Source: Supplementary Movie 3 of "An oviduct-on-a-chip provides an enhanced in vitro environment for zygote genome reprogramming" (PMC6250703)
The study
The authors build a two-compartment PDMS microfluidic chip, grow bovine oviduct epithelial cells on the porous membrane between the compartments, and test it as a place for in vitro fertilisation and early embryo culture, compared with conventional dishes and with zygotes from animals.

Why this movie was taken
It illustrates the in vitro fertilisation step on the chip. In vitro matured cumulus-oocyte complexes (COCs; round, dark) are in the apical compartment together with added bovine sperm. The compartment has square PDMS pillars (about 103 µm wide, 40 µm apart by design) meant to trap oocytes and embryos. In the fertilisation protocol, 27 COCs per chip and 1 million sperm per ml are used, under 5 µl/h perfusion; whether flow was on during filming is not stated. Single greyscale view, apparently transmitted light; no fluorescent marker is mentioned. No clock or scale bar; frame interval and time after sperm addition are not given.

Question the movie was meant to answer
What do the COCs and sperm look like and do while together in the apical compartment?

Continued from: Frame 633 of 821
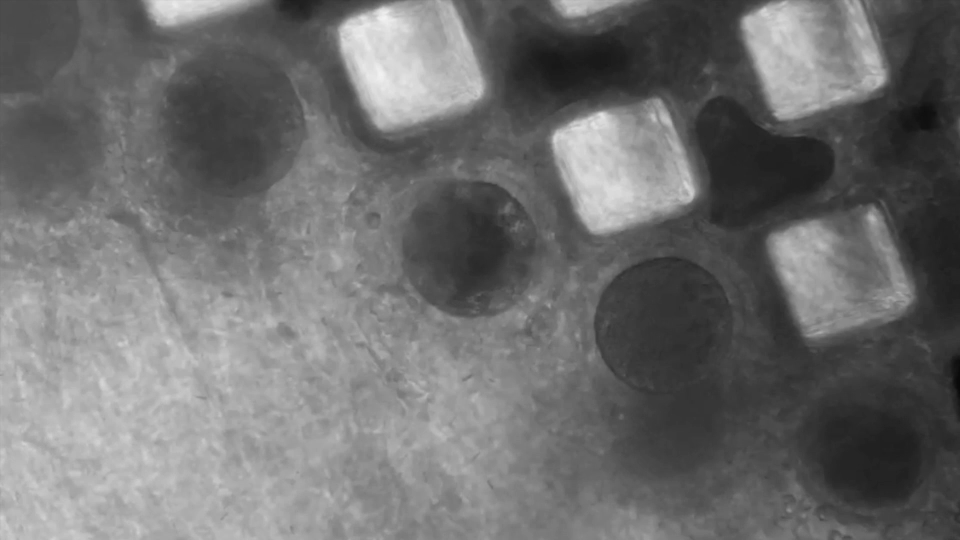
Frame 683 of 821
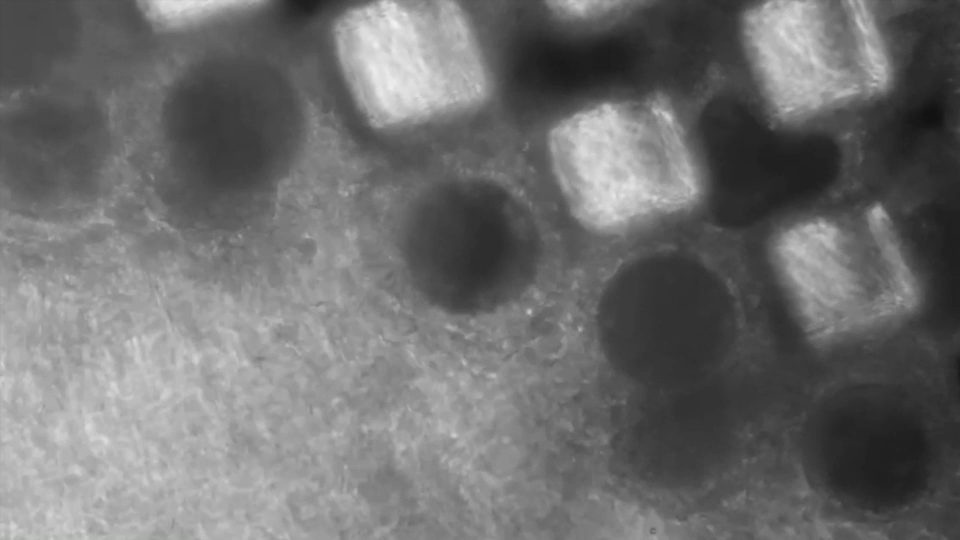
The COCs remain held at the fence with no visible cleavage, while a gradual focus change now brings a different layer of them into view. The oocyte below the fence and the patchy one lose their crisp edges. Meanwhile the bodies partly hidden beneath their neighbours, including one near the upper end of the fence, gain clearer margins, which supports oocytes stacked in depth.

Beaded, bright material sharpens along these margins and between the oocytes. It is probably cumulus cells and matrix left around the zonae, a layer sperm would have to cross, though sperm clustered there would be hard to tell apart from it. The patchy oocyte's mottling disappears as its edge blurs, again fitting uneven peripheral ooplasm. The wedged cell's free lobe looks rounder, but its notch persists and its small outward shift matches the pillars', so it is not advancing.

The long folds vanish while fine floor texture sharpens. The rods I followed before are lost too, but refocusing explains that. One dark streak below the patchy oocyte keeps its place and tilt through part of this change and could be a sperm held in the matrix; no swimmer is clear and zona binding is not shown.

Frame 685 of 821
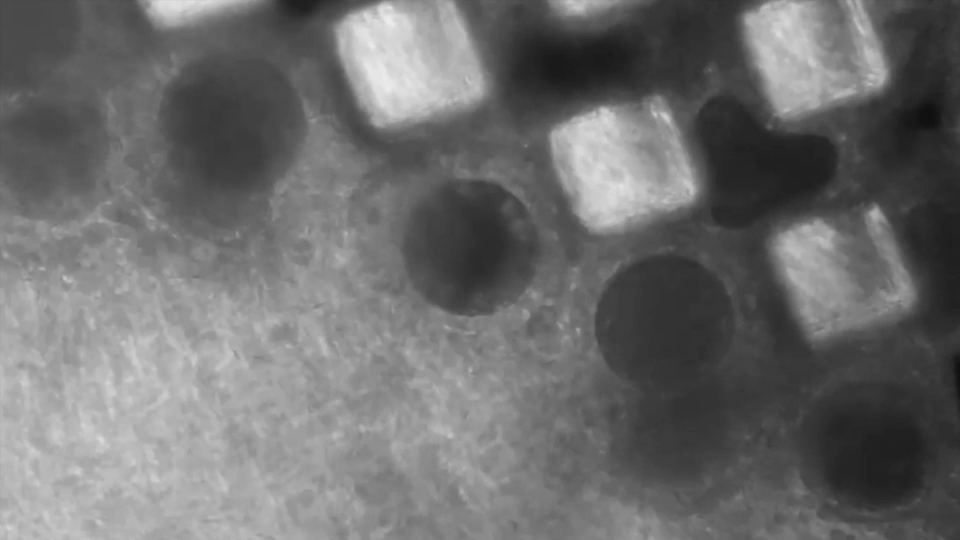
The oocytes stay at rest at the fence, and the focal plane abruptly moves back toward their widest level. Within two frames the patchy oocyte and the one below the fence regain thin, smooth edges, while the beaded material beside them gives way to a fainter, more even halo, probably zona with cumulus remnants at another depth. The patchy oocyte's pale mottling also returns inside its edge, in its former places. Such quick recovery fits a lasting unevenness in the peripheral ooplasm, rather than cytoplasm being rearranged.

The wedged cell sharpens too, and its free lobe, which I had described as rounder, looks flatter and more angular again. That reversal came with the refocusing, so it was a different level through a moulded cell and not relaxation. Its small displacement is shared by the pillars, giving no sign of transport.

Streaks over the floor cannot be matched between these depths, so no sperm can be followed across this jump in focus.

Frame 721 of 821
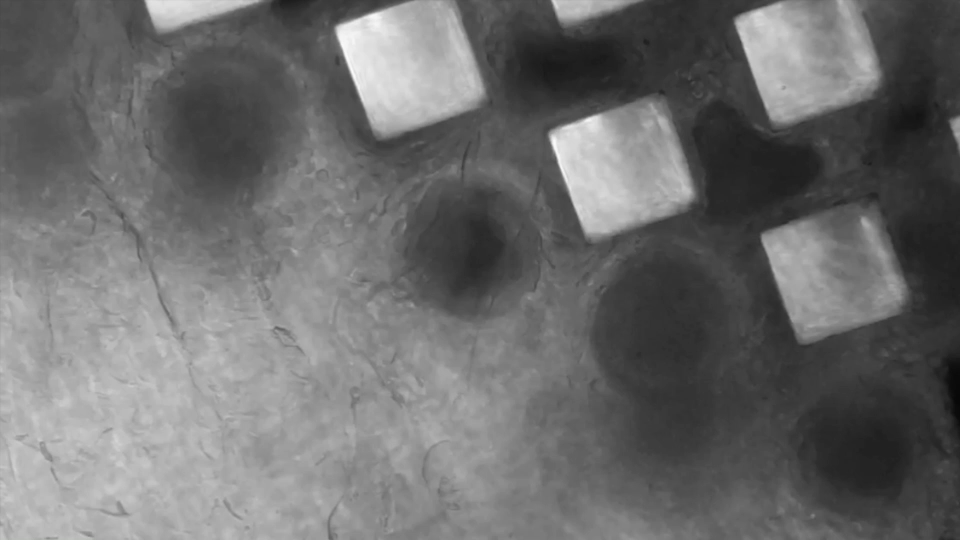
The oocytes stay held and uncleaved at the fence, while a steady focus change carries the view past their widest level toward one end of the pillars. The patchy oocyte and the one below the fence first show surface texture inside their outlines, then blur into broad halos as the pillar edges and long folds sharpen. The folds therefore lie near a pillar end, on the membrane side or the chip roof.

Thin, curved dark lines about 30 to 40 µm long also appear around the patchy oocyte, with others over the open area. They could be parts of sperm, whose tails are long and thin, but they sharpen with the folds, some of which exceed 150 µm, so small wrinkles are as likely. None is seen beating or bound to a zona.

The wedged cell's free lobe tapers gradually but keeps its notch, again probably a different level through a moulded cell. Small rounded bodies beyond it, about 10 µm across, are probably loose cumulus or epithelial cells.

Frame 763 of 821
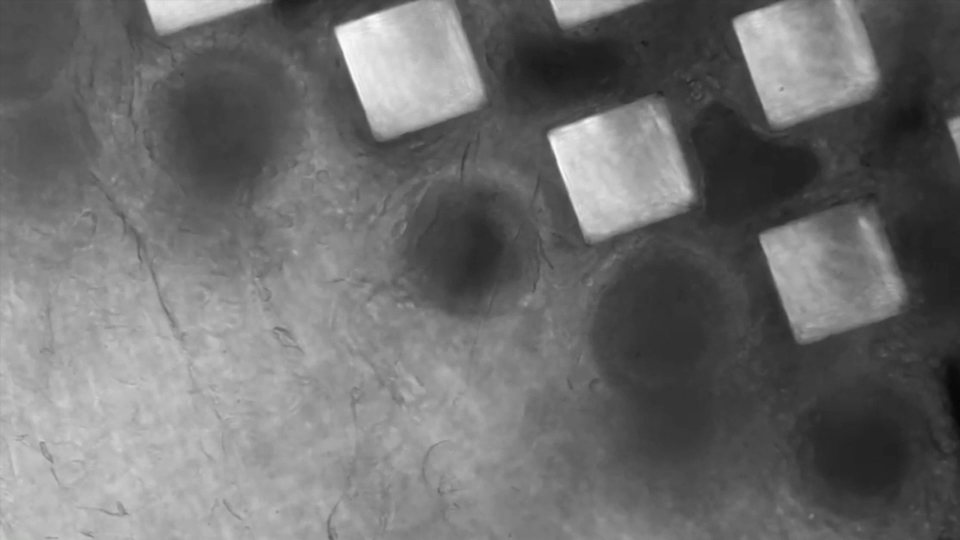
A sperm swims toward the oocytes during this nearly steady view. Between the folds and the patchy oocyte, a dark rod about 11 µm long advances roughly 44 µm in 16 frames, about 2.5 µm per frame, along its own length. It heads toward the patchy oocyte but fades from view well short of the coat. Fixed folds on both sides keep their places, so neither refocusing nor drift of the view explains it.

The thin, curved lines beside the patchy oocyte and most of those over the open area keep nearly the same shapes. A swimming sperm would have left, and a beating tail would keep changing its bend. These lines are therefore more likely fixed wrinkles or fibres, although immotile sperm remain possible.

A short dark streak, about 10 µm long, lies just outside the coat of the oocyte below the fence. It is faint at first, clear within a few frames, and then darkens and dims in the same place. It is probably a sperm head held or turning there, outside the zona, though debris is possible.

The oocytes stay uncleaved. The wedged cell keeps its notch and tapered lobe, and the round bodies beyond it hold their places, giving no sign of strong flow.

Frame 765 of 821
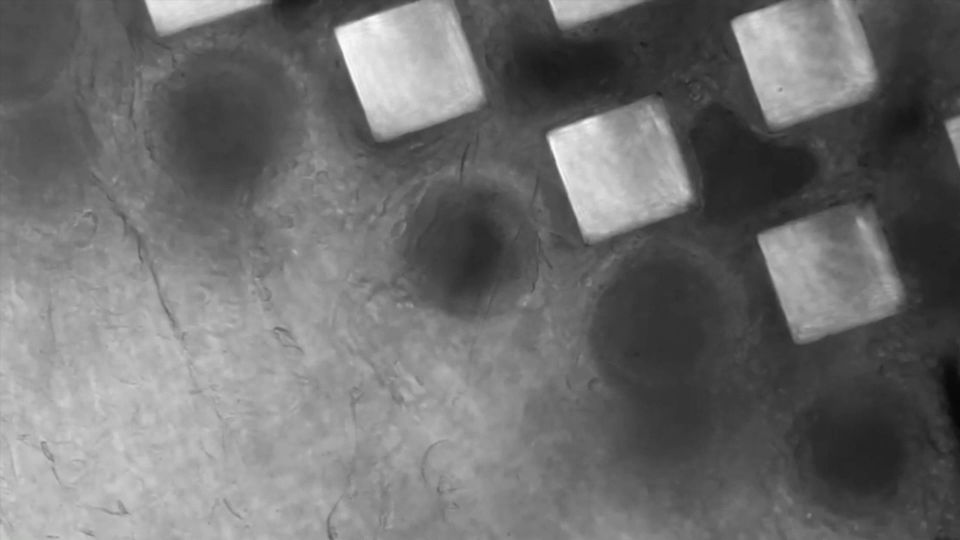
The COCs stay at rest at the fence, and the short dark streak just outside the coat of the oocyte below the fence dims but stays in its place, as does the curved mark closer to the coat. A sperm head tilting on the spot would fit, as would the slight change of focus, so this is no sign that a sperm has left. Nothing moves from the streak toward the zona over these two frames.

The fine lines beside the patchy oocyte mostly persist, with small contrast changes that give no sign of beating. The wedged cell keeps its notch and tapered lobe, and its tiny displacement is shared by the pillars around it, so it is not being carried or reshaped. The thin curved layers between it and the pillar corner also remain, perhaps compressed zona or cumulus matrix, though optical edges of the PDMS could look similar.

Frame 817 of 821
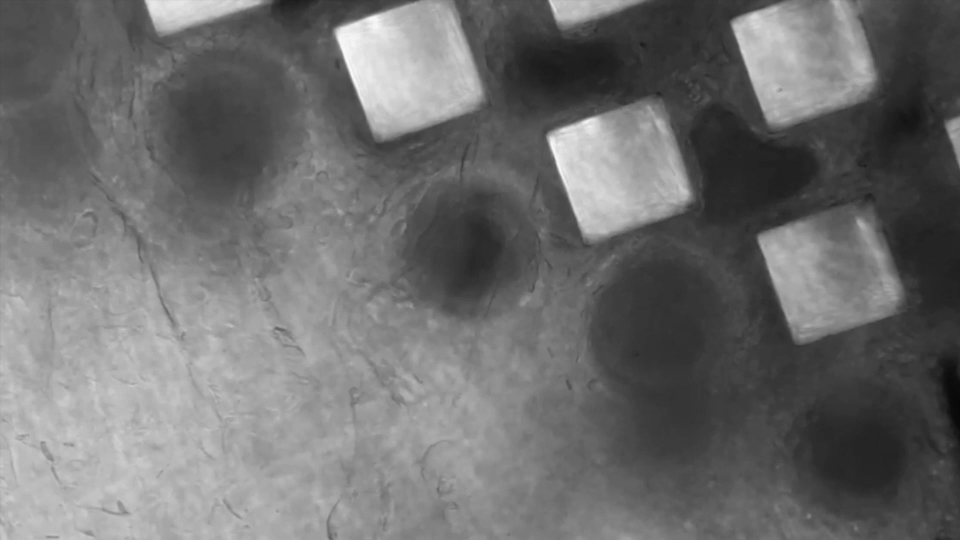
Sperm-sized rods are both held near the COCs and moving over the floor in this interval. The dark streak about 10 µm long just outside the coat of the oocyte below the fence stays in almost the same place throughout. It darkens, dims almost to nothing, and darkens again several times while the floor wrinkles stay fixed. Bovine sperm heads are flat, so a rolling head would look dark edge-on and nearly disappear face-on. This is therefore probably one sperm held in the outer cumulus matrix or on a nearby surface and turning there, although a rocking speck of debris is possible. It lies outside the zona-like coat, so it does not show zona binding.

Another rod, nearer the patchy oocyte, appears partway through and keeps its place for most of the remaining frames, as a second held sperm would. Over the open floor, a similar rod advances about 12 µm along its own length in 6 frames and is then lost, as a free swimmer leaving the focal plane would be.

The oocytes stay uncleaved at the fence, their rims slightly clearer through a small focus change, and the wedged cell keeps its notch.

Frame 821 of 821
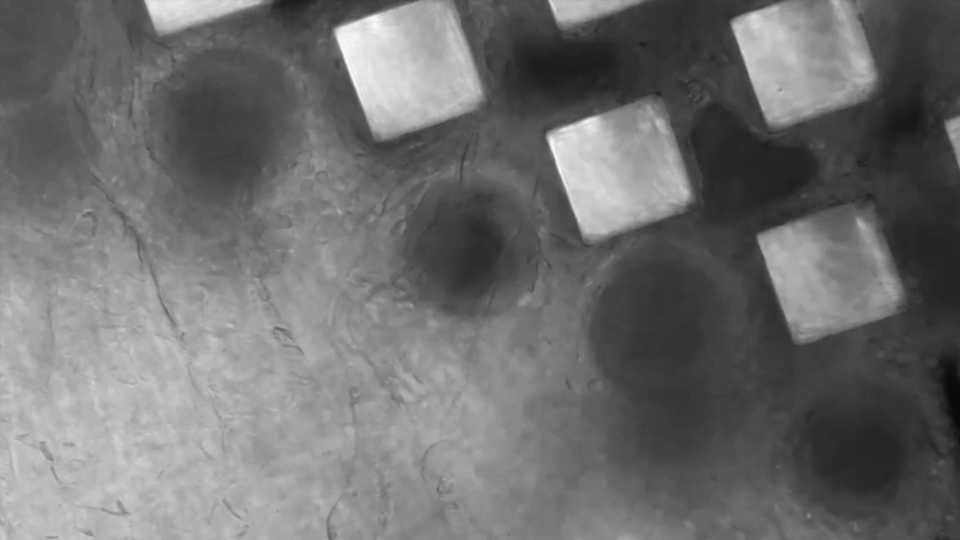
The COCs did not visibly change over these last four frames: the oocytes stay at rest and uncleaved at the fence, and the wedged cell keeps its notch. The beaded material around the oocyte below the fence softens, as does fine detail elsewhere, so this is lost image sharpness and not cumulus dispersing.

The short dark streak just outside that oocyte's coat persists in the same place and tilt, and the curved mark beside it also stays. Given its earlier repeated darkening and dimming on the spot, it is probably a held sperm, but these frames alone cannot exclude stationary debris.

The movie therefore shows oocytes retained by the pillars, with zona-like coats and probable cumulus remnants, while sperm swim over the floor beside them and a few appear held nearby. It does not show a sperm binding or penetrating a zona. The absence of cleavage says little about fertilisation, because the first bovine division usually comes about a day or more after insemination and the time filmed is unknown.

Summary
The chip brings gametes together by letting a PDMS pillar fence stop oocytes in a compartment where sperm swim around them. Only frame numbers give timing, because the real interval and time after insemination are unknown. From frame 1 to 821 the oocytes stay at the fence, some stacked in depth, with no visible cleavage, shrinkage or transport. Small displacements are shared with the pillars.

Most change in the COCs comes from refocusing, which works as an optical section. Frames 199, 421 and 685 show smooth oocyte edges near their widest level. Frame 303 best separates a zona-like coat roughly 15 µm wide, and frames 421 and 683 show probable cumulus remnants. By frames 721–821 the view lies nearer one pillar end, where fixed folds sharpen. One lobed body stays bent between pillars throughout.

Rods the size of a bovine sperm head behave in three ways. Some swim along their own length at about 2 to 3 µm per frame (403–419, 519–525, 727–745). Some creep together toward the fence at about 0.3 to 0.45 µm per frame in much of the first half, probably in a weak current. Others stay in place and turn or change contrast (601–623, 721–821).

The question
The movie answers this partly. The COCs are dark, round oocytes, probably lipid-rich, with zona-like coats and loose probable cumulus, lying still at the fence. Sperm are seen as dark rods about 10 µm long, mostly without a resolved tail, and at least a few are motile: the clearest travels about 44 µm toward the patchy oocyte in 16 frames, and another alternates dark and faint as it advances, as a rolling flat head would. Bovine sperm are known to roll as they swim along walls (PMC8387022). Near frames 607–623 one probably stops and is held on the floor. Sperm on a zona, penetration and fertilisation are not shown. Real speeds and the motile fraction cannot be given. Lack of cleavage says little, since filming time is unknown.

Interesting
First, the lobed body keeps a notch at the pillar corner in every sampled frame. It is probably one oocyte moulded by gaps narrower than itself, although a degenerating cell or two overlapping cells are possible. Such squeezing could disturb the spindle or zona. Confocal stacks with membrane, zona and spindle labels, plus follow-up of development, would test this.

Second, the patchy oocyte has a dark core and peripheral mottling that returns in the same places on refocusing (frames 199, 425, 685). I am fairly sure the unevenness is real, but not of its cause; lipid or organelle redistribution, or reduced quality, could explain it. Lipid and mitochondrial dyes, with development tracked per oocyte, would help.

Third, the streak just outside one coat stays in place through frames 721–821 while it darkens and dims. It is probably a sperm held in cumulus matrix or on a nearby surface and rolling there; confidence is moderate. Labelled sperm, faster imaging at fixed focus and a sperm-free control would separate it from rocking debris and show whether it goes on to the zona.

Fourth, the shared creep toward the fence suggests a slow current, perhaps perfusion, which may carry inactive sperm toward the oocytes. Tracer beads with the pump on and off would test this.

